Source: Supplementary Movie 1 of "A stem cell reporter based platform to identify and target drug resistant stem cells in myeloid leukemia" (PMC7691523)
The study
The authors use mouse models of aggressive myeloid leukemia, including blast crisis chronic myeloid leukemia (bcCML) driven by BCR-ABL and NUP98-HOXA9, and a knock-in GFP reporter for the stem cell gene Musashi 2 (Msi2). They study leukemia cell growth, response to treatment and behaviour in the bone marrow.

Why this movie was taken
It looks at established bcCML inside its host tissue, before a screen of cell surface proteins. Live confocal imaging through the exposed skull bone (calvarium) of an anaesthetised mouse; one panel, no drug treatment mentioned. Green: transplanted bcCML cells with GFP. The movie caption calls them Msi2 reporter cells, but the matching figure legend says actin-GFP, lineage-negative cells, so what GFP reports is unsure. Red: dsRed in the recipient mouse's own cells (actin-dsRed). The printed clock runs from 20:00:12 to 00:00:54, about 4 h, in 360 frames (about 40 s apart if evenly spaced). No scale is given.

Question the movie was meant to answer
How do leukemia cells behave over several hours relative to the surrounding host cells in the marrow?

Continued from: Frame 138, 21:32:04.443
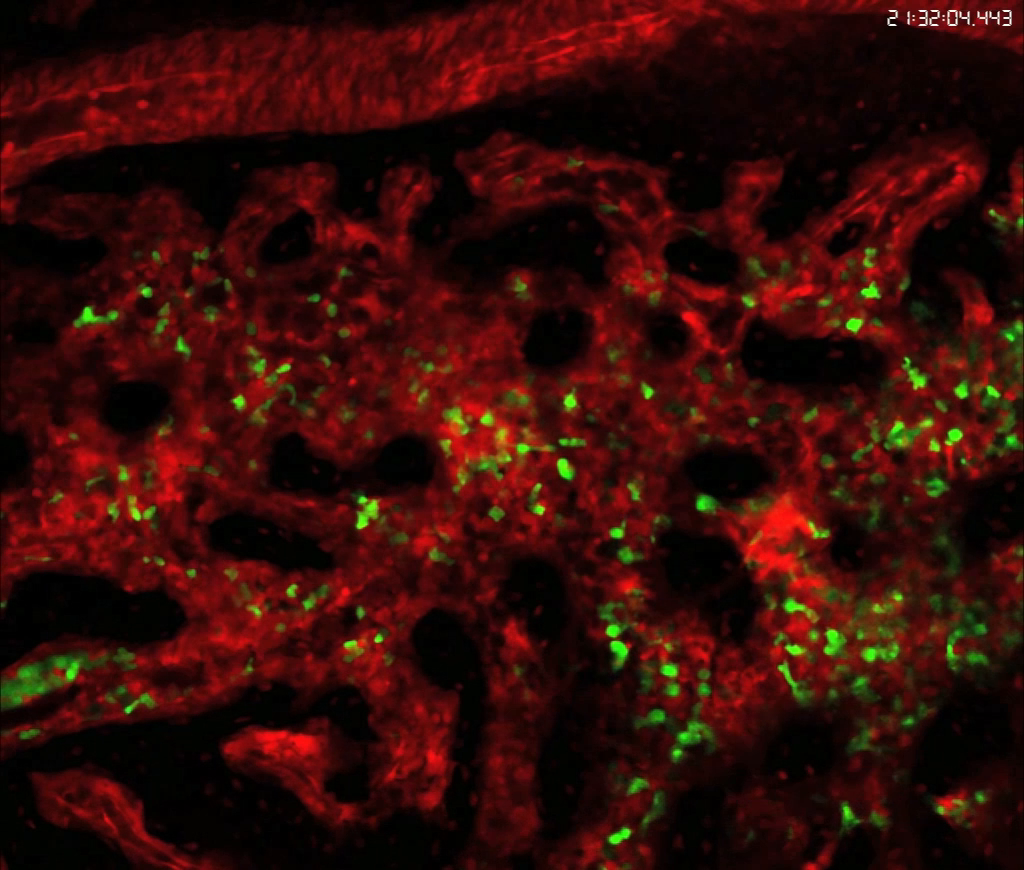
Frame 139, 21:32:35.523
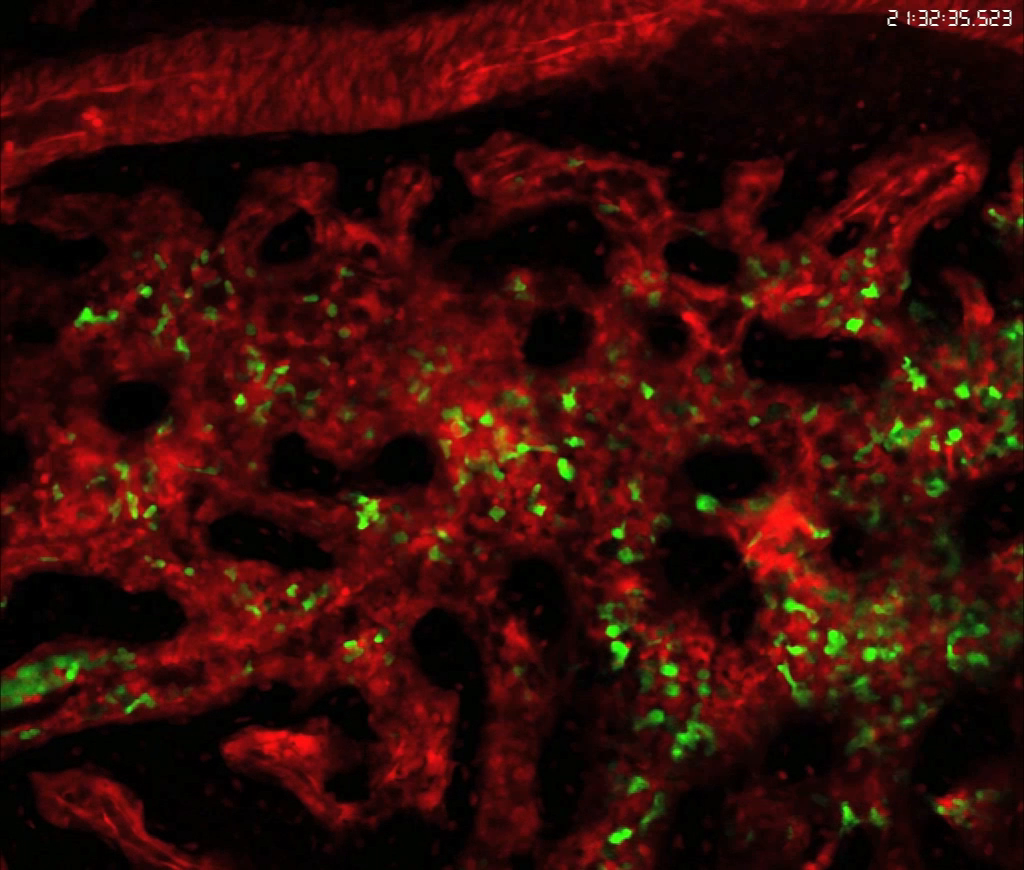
The blasts hold their places over these 31 seconds, which shows that their crawling is slow: the dense patch, the vessel-side strip and the blast hugging the small bone island keep nearly the same arrangement. Only subtle reshaping appears. In the loose group between the round bone island and the paired islands, an arched, thin blast flattens into a wavier outline while its bright neighbour becomes more pointed but stays put. This could be ordinary actin-driven flexing, although the changes are small and nearby host tissue looks softer, so a slight focal shift may contribute.

Some host cells change faster. Within the striated band, one small dsRed body disappears and a brighter pair stands out a short distance away, where only a faint body was seen before. These could be blood cells passing or briefly lodging, which modestly favours a large vessel over fibrous tissue, but one interval cannot establish flow or its direction.

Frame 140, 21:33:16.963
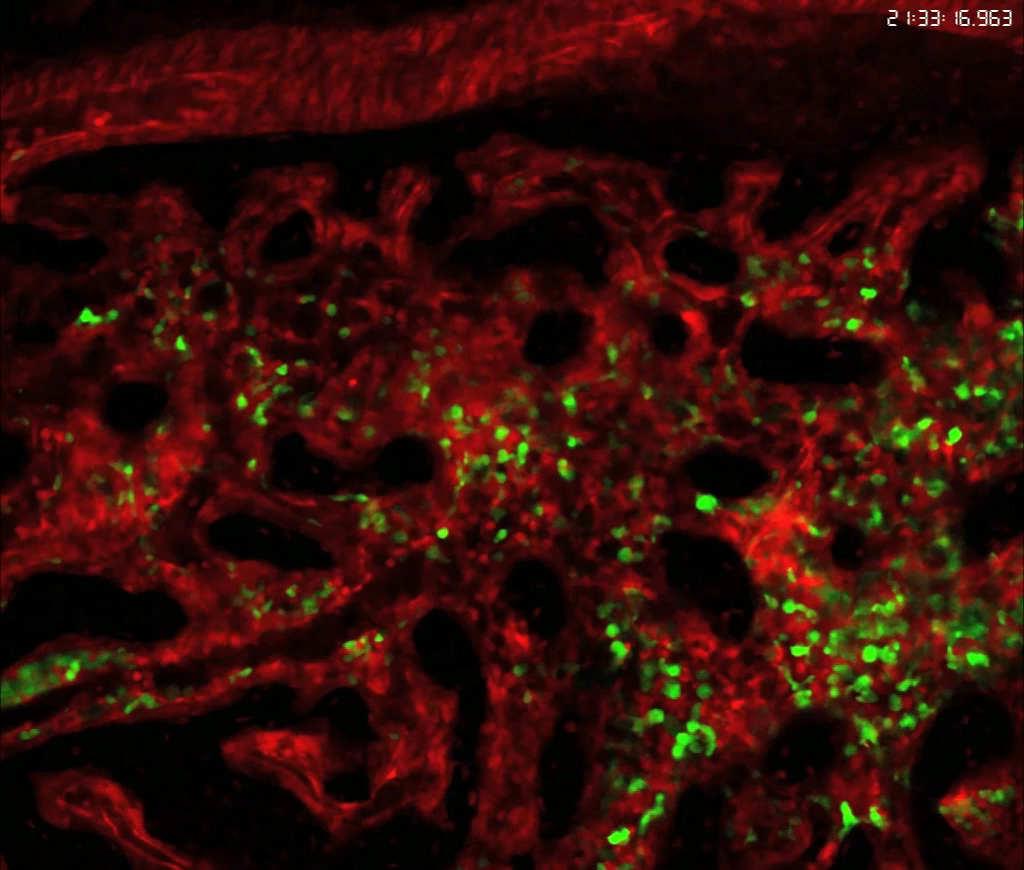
The blasts probably have not surged into the dense patch in these 41 seconds; the imaging plane has returned toward a depth where more of them lie. Many rounded blasts appear there at once, far faster than their earlier crawling, while the bone island beside the host-bright patch gains a sharper, fuller outline and the striated band's texture changes too. The leukemia is therefore layered in depth, and its blasts remain mixed with dsRed host cells.

The dark branching vessel also reopens, clearly in its lower arm and only partly in its upright one, supporting my view that much of it had been lost to focus rather than narrowing. The dimming of the dense patch that I put down partly to dispersal was probably mostly loss of focus.

Several landmarks persist: the blast hugging the small bone island, now bright and compact, and the packed vessel-side strip. The bright blast by the centre-left bone gives way to thin bodies at once, so it too has probably left the plane. At the patch's lower edge, curved blasts surround a dimmer centre, perhaps wrapping a neighbour or simply touching. New cells here are not evidence of division.

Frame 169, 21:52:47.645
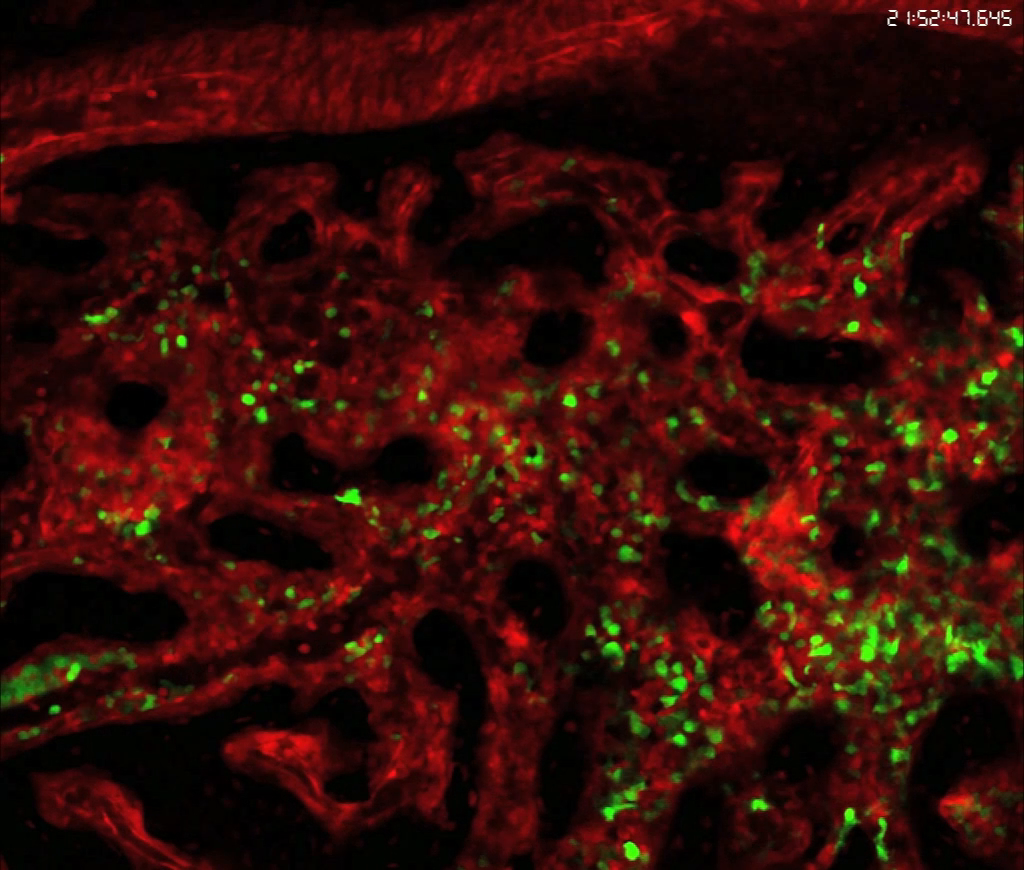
The blasts again go from compact to stretched, and because most bone outlines stay steady, crawling explains more of this than the last focal jump did. The blast hugging the small bone island flattens within about three minutes, then thins and curves into a dim crescent under the bone. This suggests actin-driven spreading along a surface, although some depth loss may add to the dimming. In the dense patch, rounded blasts become angular and bunch into upright, elongated bodies. At its lower edge, the curved group opens into separate, rounded blasts within about ten minutes, so touching neighbours now seem likelier than one cell wrapping another.

In the striated band, one flattened blast slides along the lower edge of the slit for about six minutes, and later round GFP cells appear inside the slit for a single frame each. Slow creeping against a wall and brief passage through the middle would both fit a vessel carrying leukemia cells.

The upright arm of the branching vessel fills with dsRed again, either through slow focal sinking or real narrowing. Above the patch, a bright blast keeps its place against a persistent dsRed process, as if anchored, though contact is unproven. The vessel-side strip holds. No division is evident.

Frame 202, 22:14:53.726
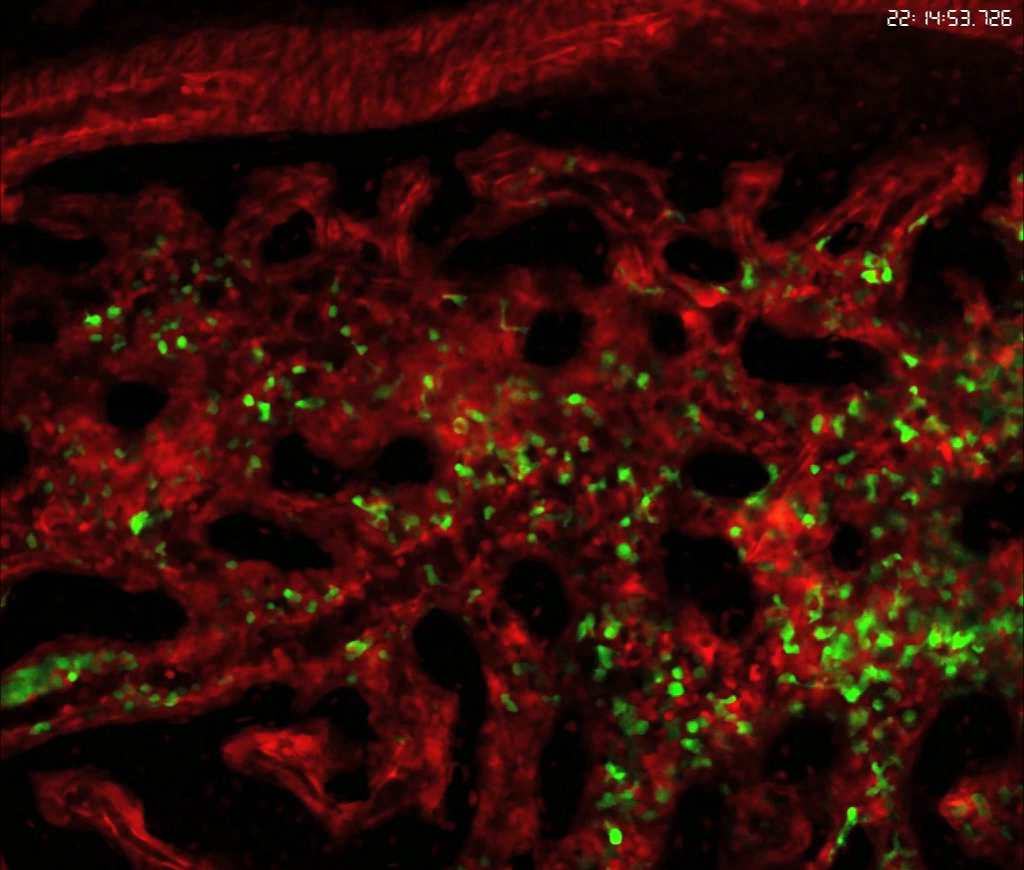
The blasts keep crawling, and even steady ones can loosen their hold. The bright blast beside the centre-left bone, which may not be the cell seen there before the focal jump, stays compact for about 15 minutes, then in the last seven gives way to thin, curved bodies a cell width or two farther along the marrow. It probably stretched and shifted, though a neighbour may have joined it.

In the gap between the lower bone islands, beneath the dense patch, one blast turns from broad to flattened, hooked, briefly looped and finally branched without leaving. This fits actin-driven probing of a confined space, and the passing loop suggests a cell can fold on itself. In the patch, blasts regroup into touching clusters that re-form within minutes.

Near the upper marrow edge, blasts gather rather than divide: beside an upright one that tilts and rounds, a faint neighbour brightens and comes alongside, and a thin blast beside the bone draws in to touch them. The crescent under the small bone island ends as a rounded body at that edge, while GFP appears along its opposite side. More GFP cells show briefly in the slit of the striated band. Blurring at the far marrow edge is probably focal. The vessel-side strip still holds.

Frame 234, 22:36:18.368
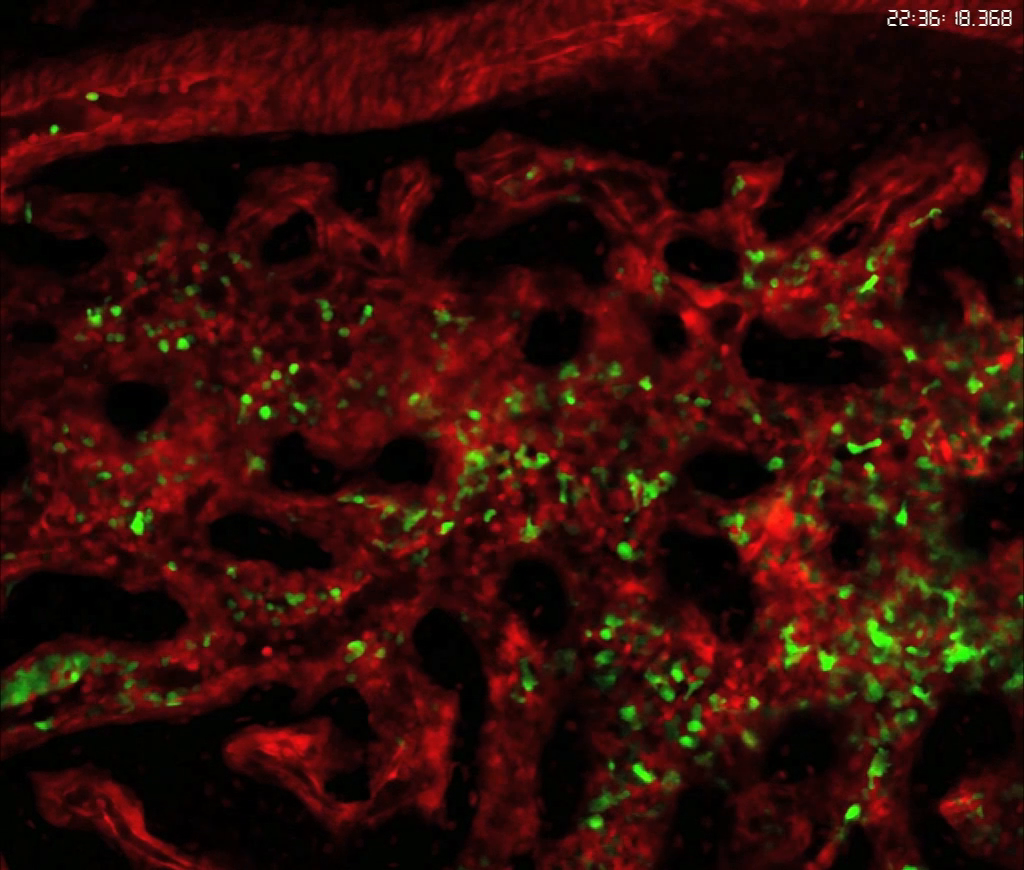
A leukemia cell now holds firmly inside what is probably a blood vessel. After others pass briefly, in the last five to six minutes a rounded GFP cell settles on the lower wall of the slit within the striated host band and stays to the end, when a second lies against the upper wall. dsRed cells meanwhile change place around it from frame to frame, which strengthens my vessel reading. Blood-borne cells would normally sweep past between frames, so staying suggests adhesion to the wall; entry from nearby marrow was not seen. The band around the slit could be the vessel's own muscular wall or a fibrous suture, the tissue that joins skull bones (PMC6193039).

Within the marrow, blasts in the dense patch become angular and branched, and midway a long upright extension appears at its outer side, persisting before bending and fragmenting. It could be one stretched blast or several aligned. Above the host-bright patch, a blast ends dumbbell-shaped, as if squeezing through a tight gap; division is possible but unproven.

Near the upper marrow edge, the touching bodies become one compact group around a dsRed centre, then a slender blast. The vessel-side strip holds.

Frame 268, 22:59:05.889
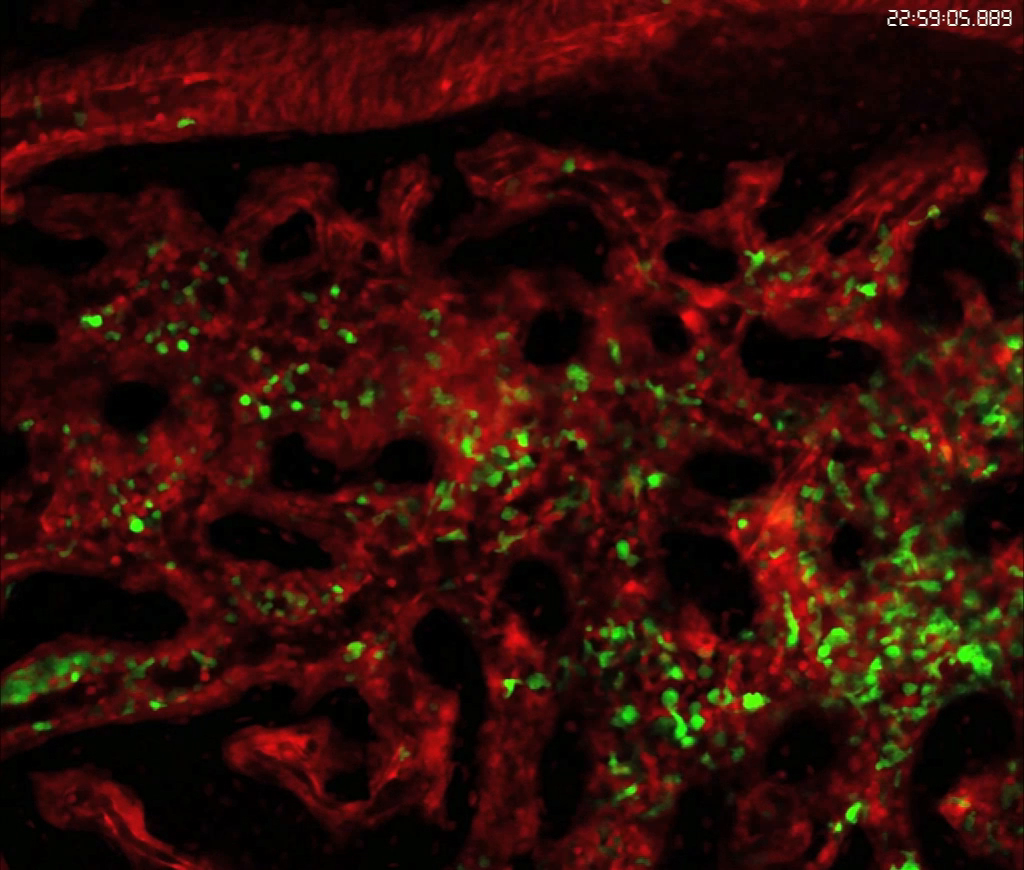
Leukemia cells in the vessel adhere and crawl. The rounded one stays on the lower wall of the slit for about 18 more minutes before stretching and loosening. Beside it an elongated cell creeps along the wall by about two cell diameters in six minutes, then turns back; flow would carry a loose cell only one way. A third, farther along, is held or crawling for the last ten minutes, while others show for a single frame. At the very end a slender cell in the lumen stretches to the upper wall.

In the marrow, one blast gives a clear view of a long extension. At the lower margin of the dsRed-bright host patch, a compact blast grows an upright process about midway. It stays drawn out for some ten minutes, then loses its broad base, leaving a slender body along the host cells. This fits an actin-driven front with the rear drawn in behind, although its base may have left focus. Above that patch, the dumbbell-shaped blast thins and dims without leaving two equal cells, so squeezing now looks likelier than division. In the dense patch, blasts clump early and later spread into many separate bodies; slight refocusing probably adds some of these. The vessel-side strip remains in place.

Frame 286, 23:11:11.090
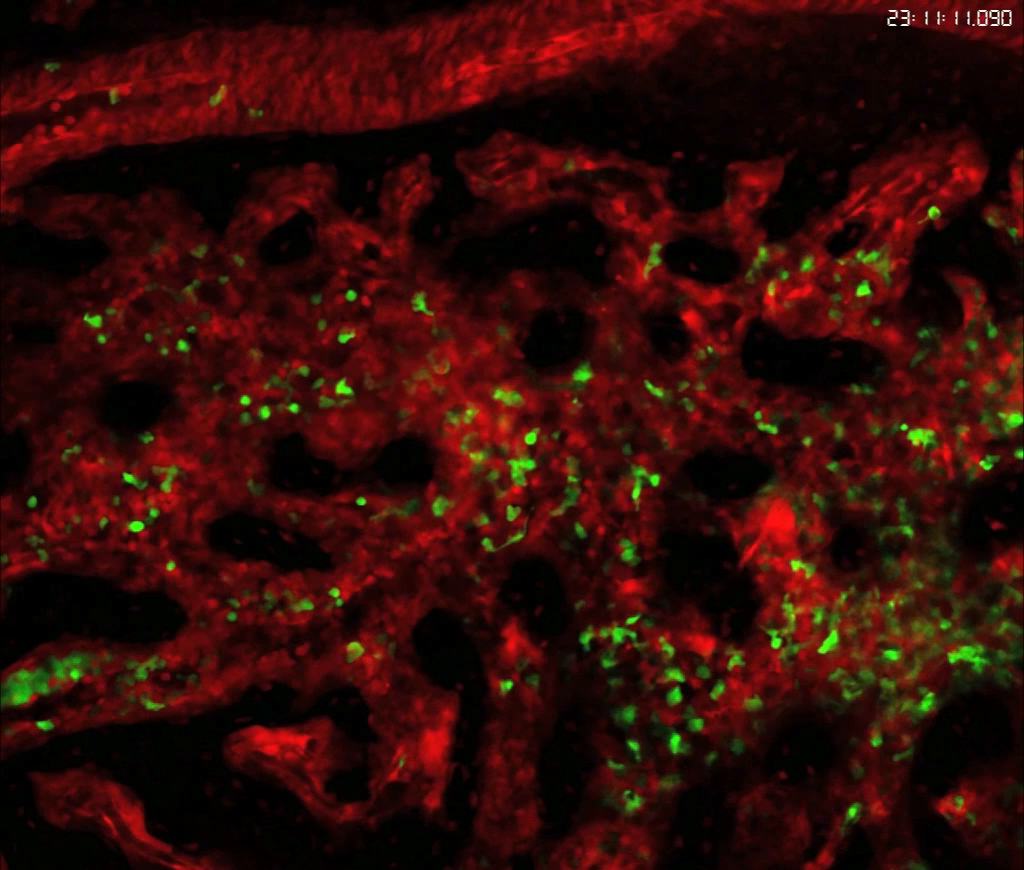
A leukemia cell now appears to leave the vessel. Lying slender across the slit's upper wall at first, it narrows at the wall line within about a minute and by two minutes lies wholly in the striated tissue outside, bright and elongated; it then crawls on to the tissue's outer margin. This looks like diapedesis: other leukocytes are known to adhere, crawl to endothelial junctions and then cross (PMC3603207). With one plane and no vessel marker, a cell creeping over a curved wall is not excluded. A second elongated cell can be followed throughout, advancing about three cell diameters in 12 minutes along the far end of the slit, far too slowly for rolling.

In the marrow, the blast beside the dsRed-bright host patch stretches into a bent form, then shortens again in nearly the same place. Above the lower bone, a compact blast draws into a thin upright body before fading. The branched group at the far side of the patch stays put, sending out a fine process for a few minutes.

The dense patch blurs from about the middle onward as host texture changes and the dsRed-bright patch looks more compact. This is probably a focal shift, not blast loss or host contraction. The vessel-side strip holds, and no division is evident.

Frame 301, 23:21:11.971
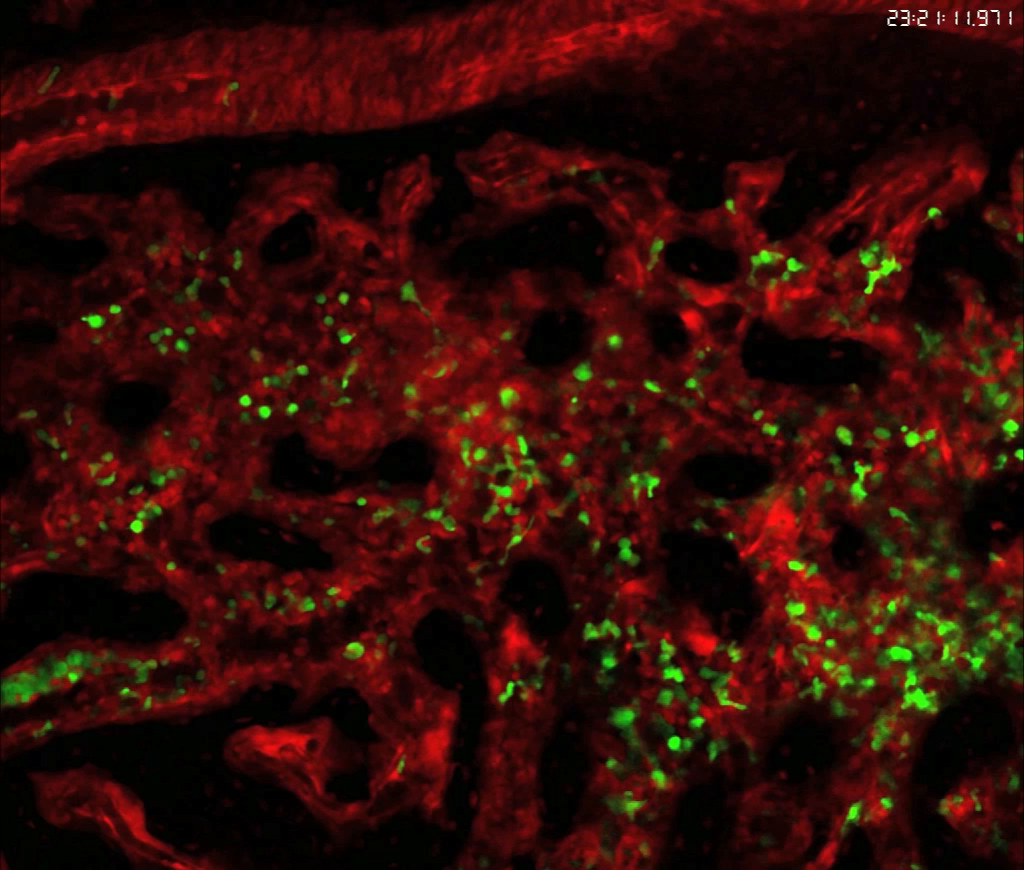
The leukemia cell outside the vessel keeps probing: it rests at the outer margin of the striated tissue for about eight minutes, hooked and changing outline, then stretches back toward the vessel wall. The crawling cell at the slit's far end can be followed throughout; it advances by roughly a cell diameter, then bends back. Another hangs from the upper wall in one place. Such slow, reversing movement supports adhesion and crawling over rolling.

The dense patch fills with sharp blasts again from about the middle onward, as the dsRed-bright host patch becomes less compact. This reverses the last blurring, so returning focus explains it better than influx or growth. Real reshaping continues within it: one broad blast in its centre brightens but holds its place, while above it compact bodies give way late to a branched form, either one cell with protrusions or touching neighbours.

Below the host-bright patch, blasts pass through an upright, jagged cluster, then end as separate compact bodies. In the central marrow, another blast draws into a wedge with a long tail, as if pulling through a gap. The vessel-side strip holds, and no division is evident.

